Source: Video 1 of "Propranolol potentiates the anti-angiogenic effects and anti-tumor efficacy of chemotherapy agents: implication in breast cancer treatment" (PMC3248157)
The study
The authors test propranolol, a beta-adrenergic receptor blocker, alone and together with the chemotherapy drugs 5-fluorouracil or paclitaxel, on cultured human cancer and endothelial cells and on breast tumours in mice.

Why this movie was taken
It belongs to a time-lapse set using the Matrigel assay, in which cells of the human microvascular endothelial line HMEC-1 are seeded on a layer of solidified Matrigel and filmed. The four videos are no drug, 10 µM propranolol, 10 nM paclitaxel, and both drugs. This file is taken to be the no-drug control from the file order; nothing in the frames names the treatment. Single panel, greyscale transmitted-light images with no fluorescent marker apparent, 5X objective, cells kept at 37°C and 5% CO2. One frame every 5 min for 9 h (109 frames); the yellow clock at top left reads hours:minutes:seconds. No scale bar.

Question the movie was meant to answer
How do the shape, position and arrangement of endothelial cells on Matrigel change, if at all, over 9 h without drug?

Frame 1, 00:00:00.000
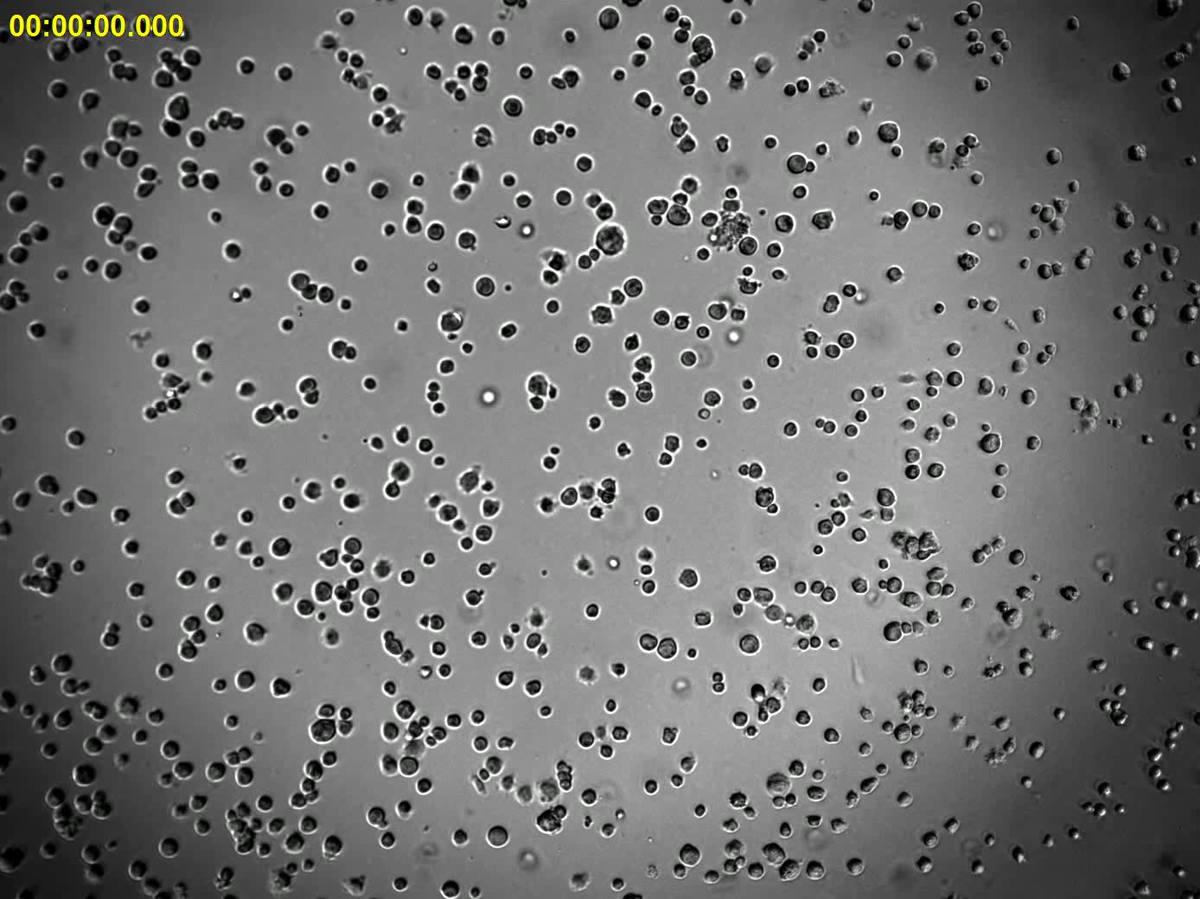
These are HMEC-1 cells, a human microvascular endothelial line, newly seeded on solidified Matrigel, a basement-membrane gel rich in laminin and collagen IV that also carries growth factors. In other work, endothelial cells on this gel bind it through integrins, spread, and pull on it with actomyosin. The resulting tension in the matrix, together with protrusions and cell-cell contact, guides neighbours into cords that join as a mesh, a simplified model of the morphogenetic part of angiogenesis. The wider study asks whether propranolol and paclitaxel disturb this behaviour. This film, presumably the drug-free control, should show what the cells do unaided.

At time zero the cells have not yet organised. Nearly all are round with smooth, sharp outlines and no clear protrusions, as expected of cells that were detached for seeding, with cortical tension still outweighing adhesion; whether integrins have already engaged cannot be seen. They lie scattered as singles, pairs and small clumps, with wide bare gel between them and no cords. The touching cells probably landed together or were incompletely dissociated, so contact here is not evidence of assembly. Cell size varies considerably, and a few ragged, granular aggregates are probably damaged cells or debris. The many closely spaced neighbours could give the cells short distances to bridge once they start to spread.

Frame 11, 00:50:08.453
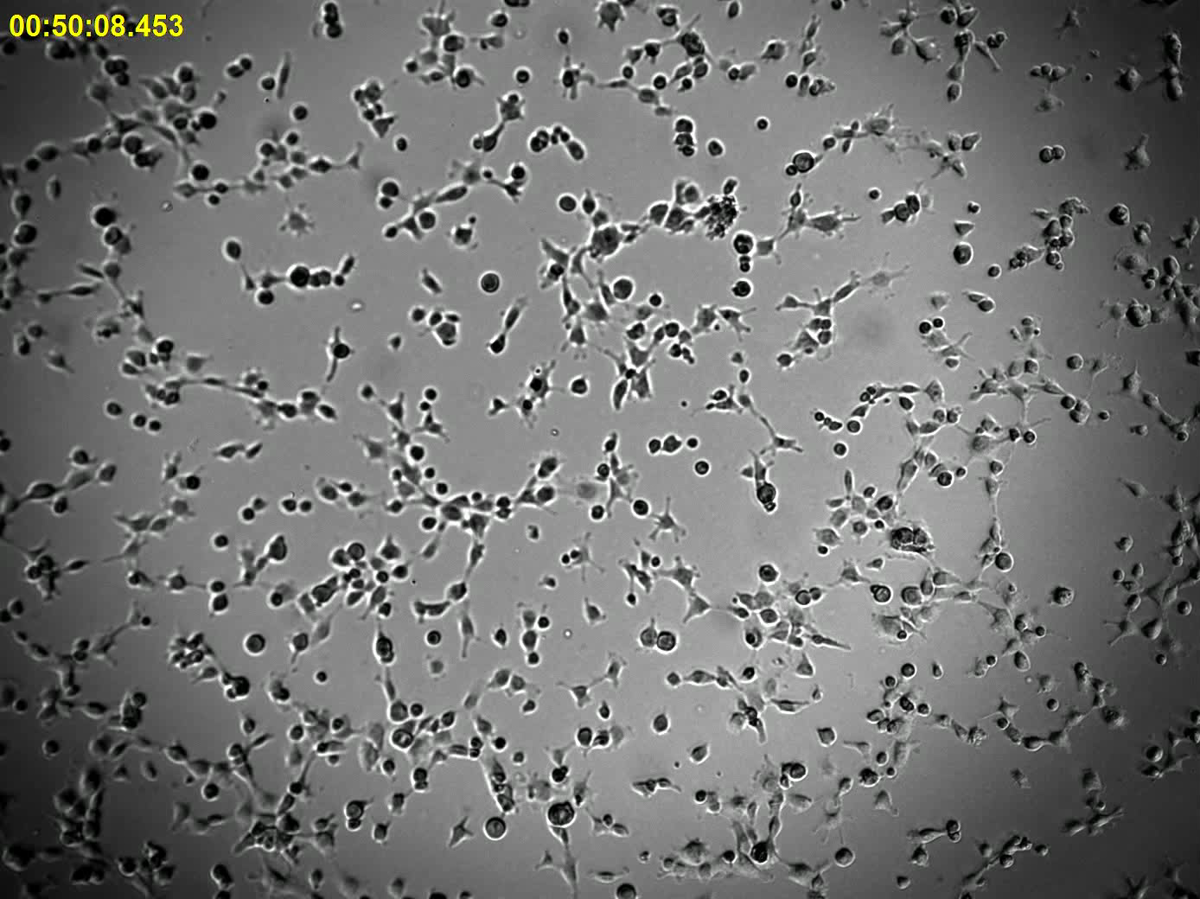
The HMEC-1 cells have attached, spread and begun linking into short cords, all within 50 minutes. By about 10 minutes some round cells already carry ragged fringes or short spikes, so adhesion now locally overcomes cortical tension. Integrin binding to laminin and collagen IV probably drives this by triggering Rac/Cdc42-dependent actin assembly. By 25 minutes many cells are star-shaped, extending several short processes as if probing in all directions. From about 35 minutes, many that meet a neighbour elongate along the line joining them, and chains of spindle-shaped cells now span gaps that were bare, while some isolated cells remain stellate. This suggests that contact, or tension passed through the gel, stabilises one axis, though neither force nor junctions are visible.

Close spacing does seem to have helped, since cords form first where cells were dense. Rearrangement of existing cells accounts for this; division is not needed. Many cells are still round, perhaps slow to attach, perched on others, or non-viable, and the network remains fragmentary.

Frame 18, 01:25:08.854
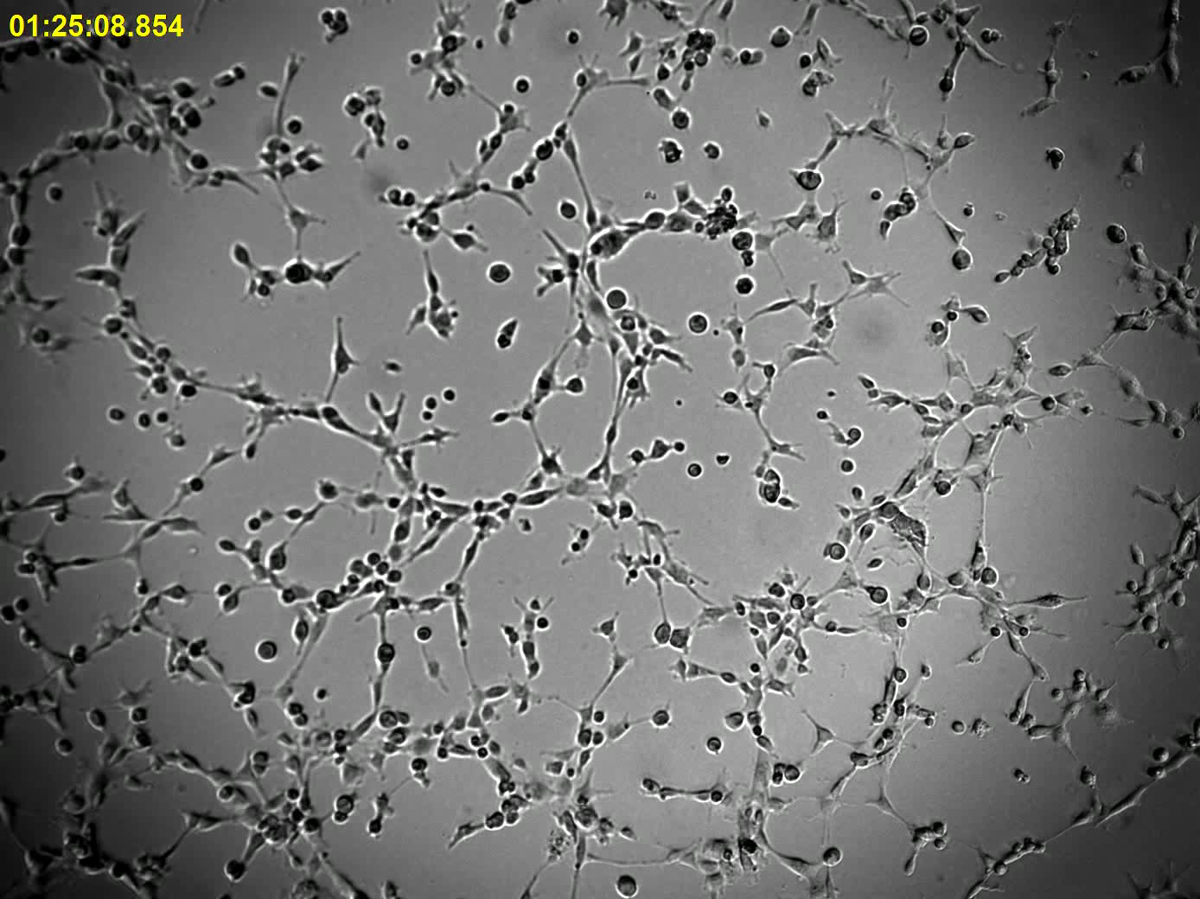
The HMEC-1 cells are now joining their short cords into a branching network, with the first closed meshes. By about 1:10 the chain on the left has linked to the central one, and a cord descending from the upper cluster meets them, partly enclosing bare gel. Elsewhere, cells stretch long, thin processes across gaps to neighbouring groups, and several multicellular links straighten and narrow. Straightening suggests actomyosin tension along the cords, with branch points probably anchoring pulls from several directions; passive alignment along strained gel could contribute, but matrix fibres are not visible. Cells gather into the cords as the spaces between them clear, so the existing population is being redistributed.

One granular aggregate flattens and tapers into a cord, so it may contain living cells rather than just debris, although attached neighbours could be towing it. Many round cells remain outside the network, and several chains still end blindly.

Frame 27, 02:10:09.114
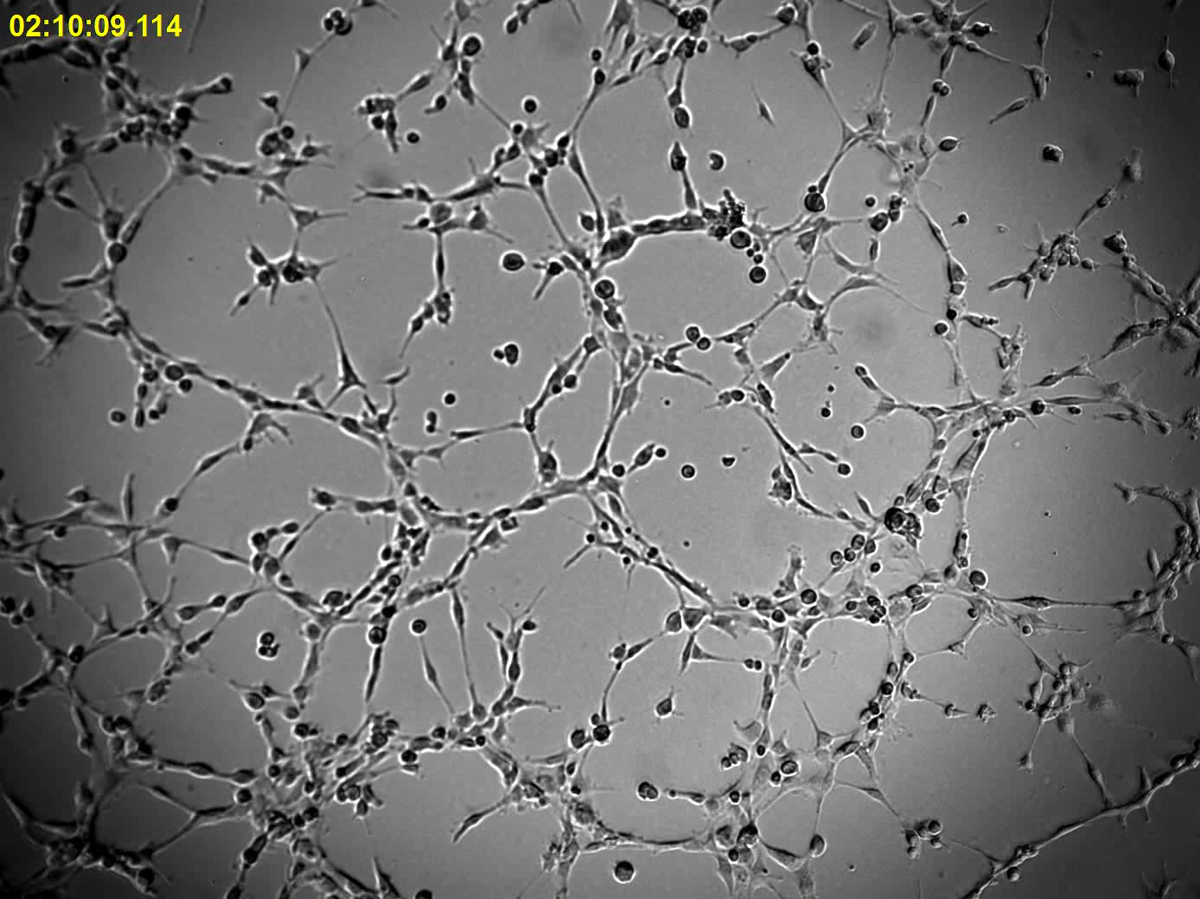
The HMEC-1 cells are turning a patchwork of cords into a largely continuous mesh by bridging remaining gaps and compacting existing links. Between the central junction and the cell-rich node below and to its right, loosely aligned stellate cells draw together by about 1:50, then form one straighter, denser cord. Side-by-side gathering like this suggests actomyosin contraction together with cell-cell adhesion, probably cadherin-based, though neither is labelled.

Several blind chains find partners: one grows down to the right-hand node, enclosing a large mesh, while a chain from the upper right descends to join the right-hand branch. An isolated star-shaped group is now tethered to the left cord by one cell's long process.

The broad granular aggregate at the right-hand node shrinks into a compact dark mass; contraction or pulling by neighbours could explain this, and its viability remains uncertain. Some round cells still sit unincorporated inside the meshes, so not every seeded cell contributes.

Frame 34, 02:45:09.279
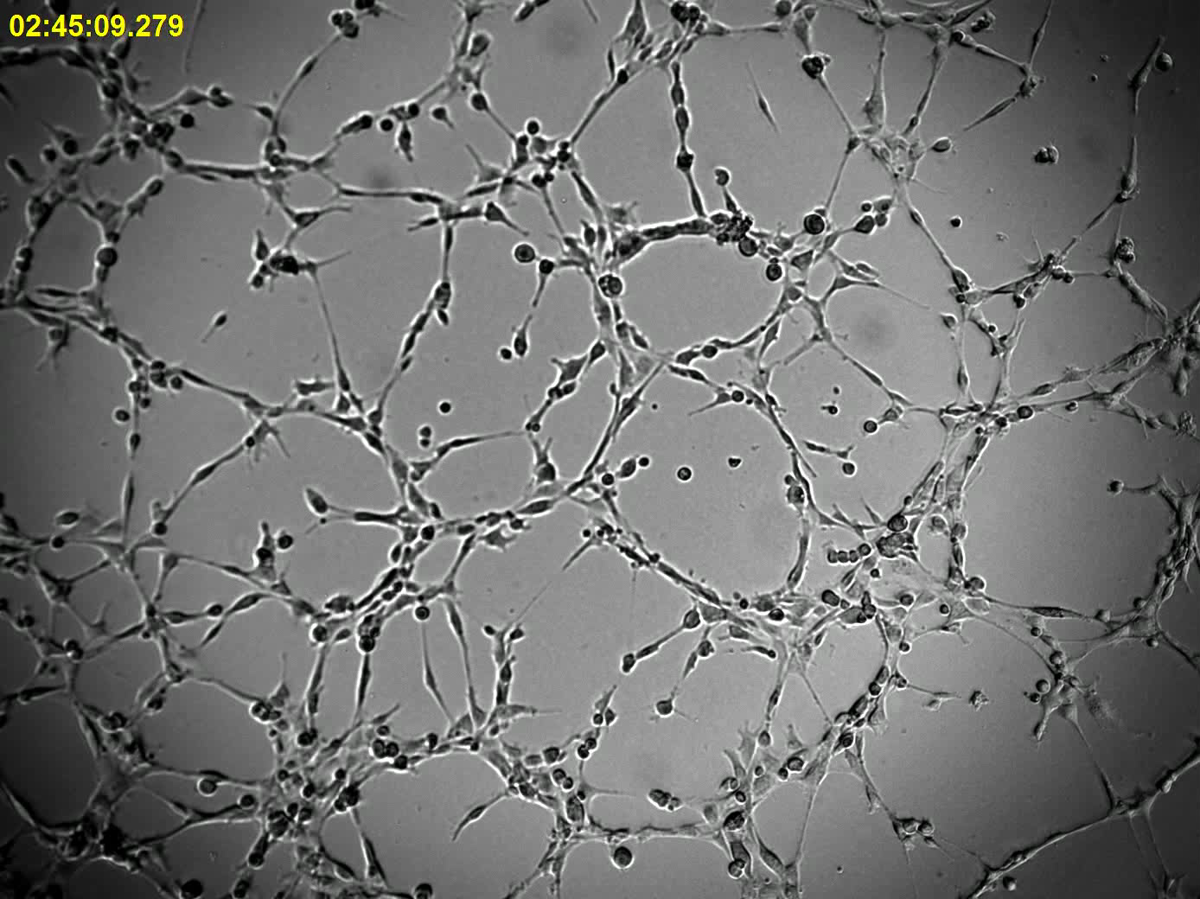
The HMEC-1 cells are closing most of the remaining gaps and remodelling the mesh. In the centre right, the descending chain meets a cell reaching up from the lower node by about 2:35, and their joint cord soon follows a smooth arc around the bare gel. Both sides extend toward this meeting, which suggests probing protrusions that stabilise on contact, perhaps guided by strain in the gel. Nearby, the tip cell of a blind chain bridges to the stellate cluster by about 2:30. The hanging upper-central chain reaches the left cord, and the formerly separate group at the far right is now tied in.

Links also appear to fail: the chain beneath the lower node has parted, leaving a blind end. Weakly anchored bridges probably give way as tension builds, so assembly and pruning overlap, though force is not measured. The smooth arcs fit contractile cords settling between anchored nodes. Several round cells inside the meshes barely move, consistent with poor adhesion or lost viability.

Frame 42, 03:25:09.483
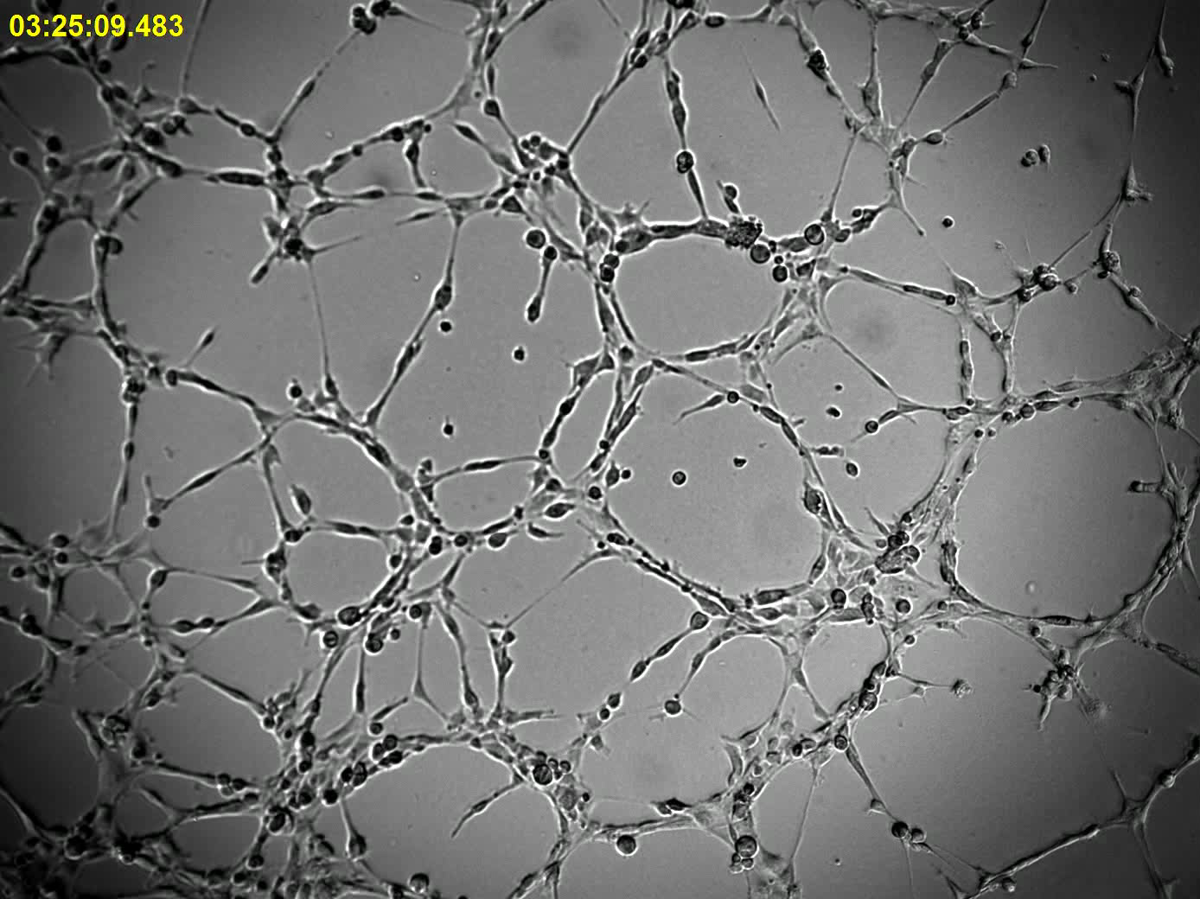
The HMEC-1 mesh is now maturing through exchange as much as growth, with new links forming while others are lost. Below the central cord, a blind chain and cells extending from the lower cluster meet at about 3:00 to 3:05, dividing a large gap. On the left, a blind chain joins the once-isolated cluster around the same time, rounding off a smaller mesh.

At the upper right, the cord descending from the stellate cluster parts late in the interval, leaving a spiky blind end, while cells from the neighbouring junction now span to its former target by a thicker route. Tension may thus shift onto better-populated links, though cause and effect cannot be told apart here.

At the right-hand node, cells fill the space beside the adjoining cord, and a short row of round cells disappears as a distinct group by about 3:00, probably by spreading or being gathered in. Late recruitment therefore seems possible, although isolated round cells inside the large mesh remain inert.

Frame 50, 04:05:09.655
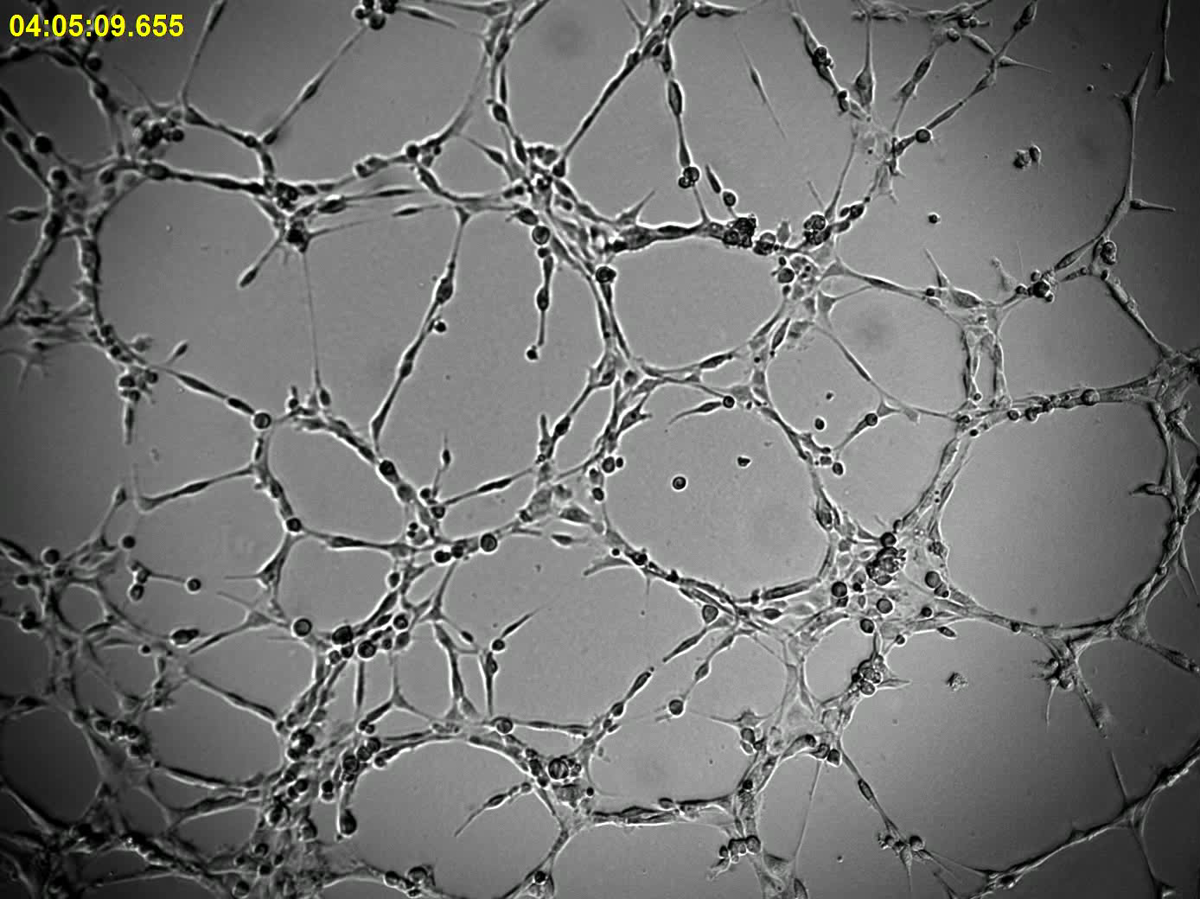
The HMEC-1 network is consolidating: neighbouring cords merge and weak bridges disappear. Two parallel strands descending from the upper junction zip into nearly one. The oval mesh just below them, above the central junction, loses roughly half its bare area but stays open, and two strands farther right also converge. Probably actomyosin pull and cell-cell adhesion draw them together, although gel contraction could contribute.

Below the central cord, the long process crossing the large gap is lost by about 3:40, leaving a short stub. By about 3:35, a cord extending from the lower cluster joins the end cells of the oblique chain. That chain's own middle stays barely joined, so the new route is still weak. On the left, a vertical cord thins to a faint strand, and a nearby link breaks up, leaving rounded cells that have probably lost adhesion or tension.

In the large upper mesh, a second hanging chain, close to the central strands, lengthens to a round cell formerly alone in its mesh, so recruitment, or at least contact, continues. Two cells in the large central mesh remain round and nearly stationary.

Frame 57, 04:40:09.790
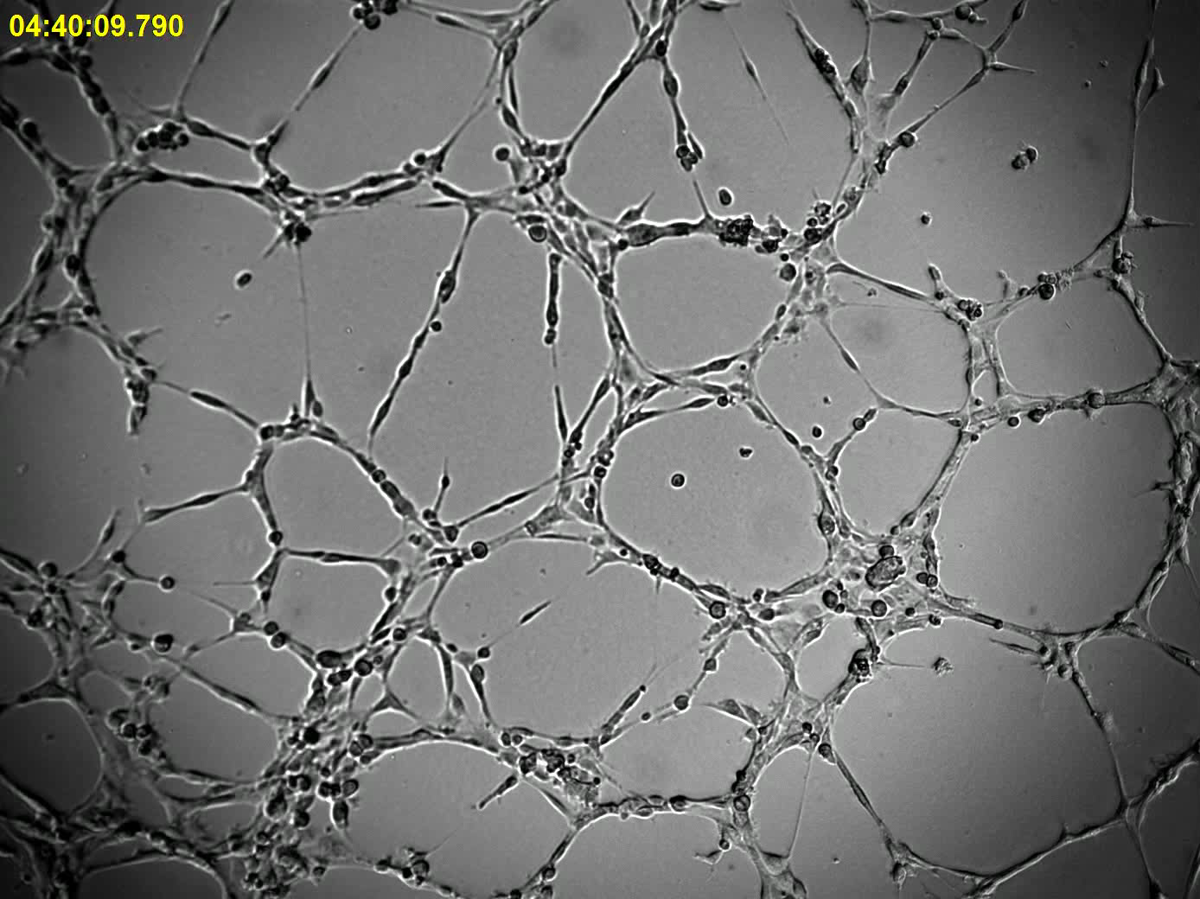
The HMEC-1 network is still trading weak links for better-supported ones, now dividing its largest upper mesh. The chain hanging beside the central strands swings rightward, its terminal round cell moving with it, which supports real attachment. From about 4:20, spindle cells beside the lower junction stretch upward, and by 4:40 a thin bridge joins the two. As before, both sides extend toward the meeting, consistent with protrusion guided by local cues, perhaps strain in the gel. Just beside this bridge, the oval mesh above the central junction is squeezed almost shut as its two cords draw together.

Poorly supported cells are shed. A tip cell left of this mesh loses its tether and rounds up by about 4:20, suggesting that its adhesion failed. A spindle cell below the central cord moves away from its chain, leaving only a fine thread, so migration can also thin links. The faint strand on the left disappears, opening that mesh.

At the right-hand node, the granular cluster compacts into a smoother mass, probably through cell-cell adhesion and contractility. Isolated round cells in the central mesh stay inert.

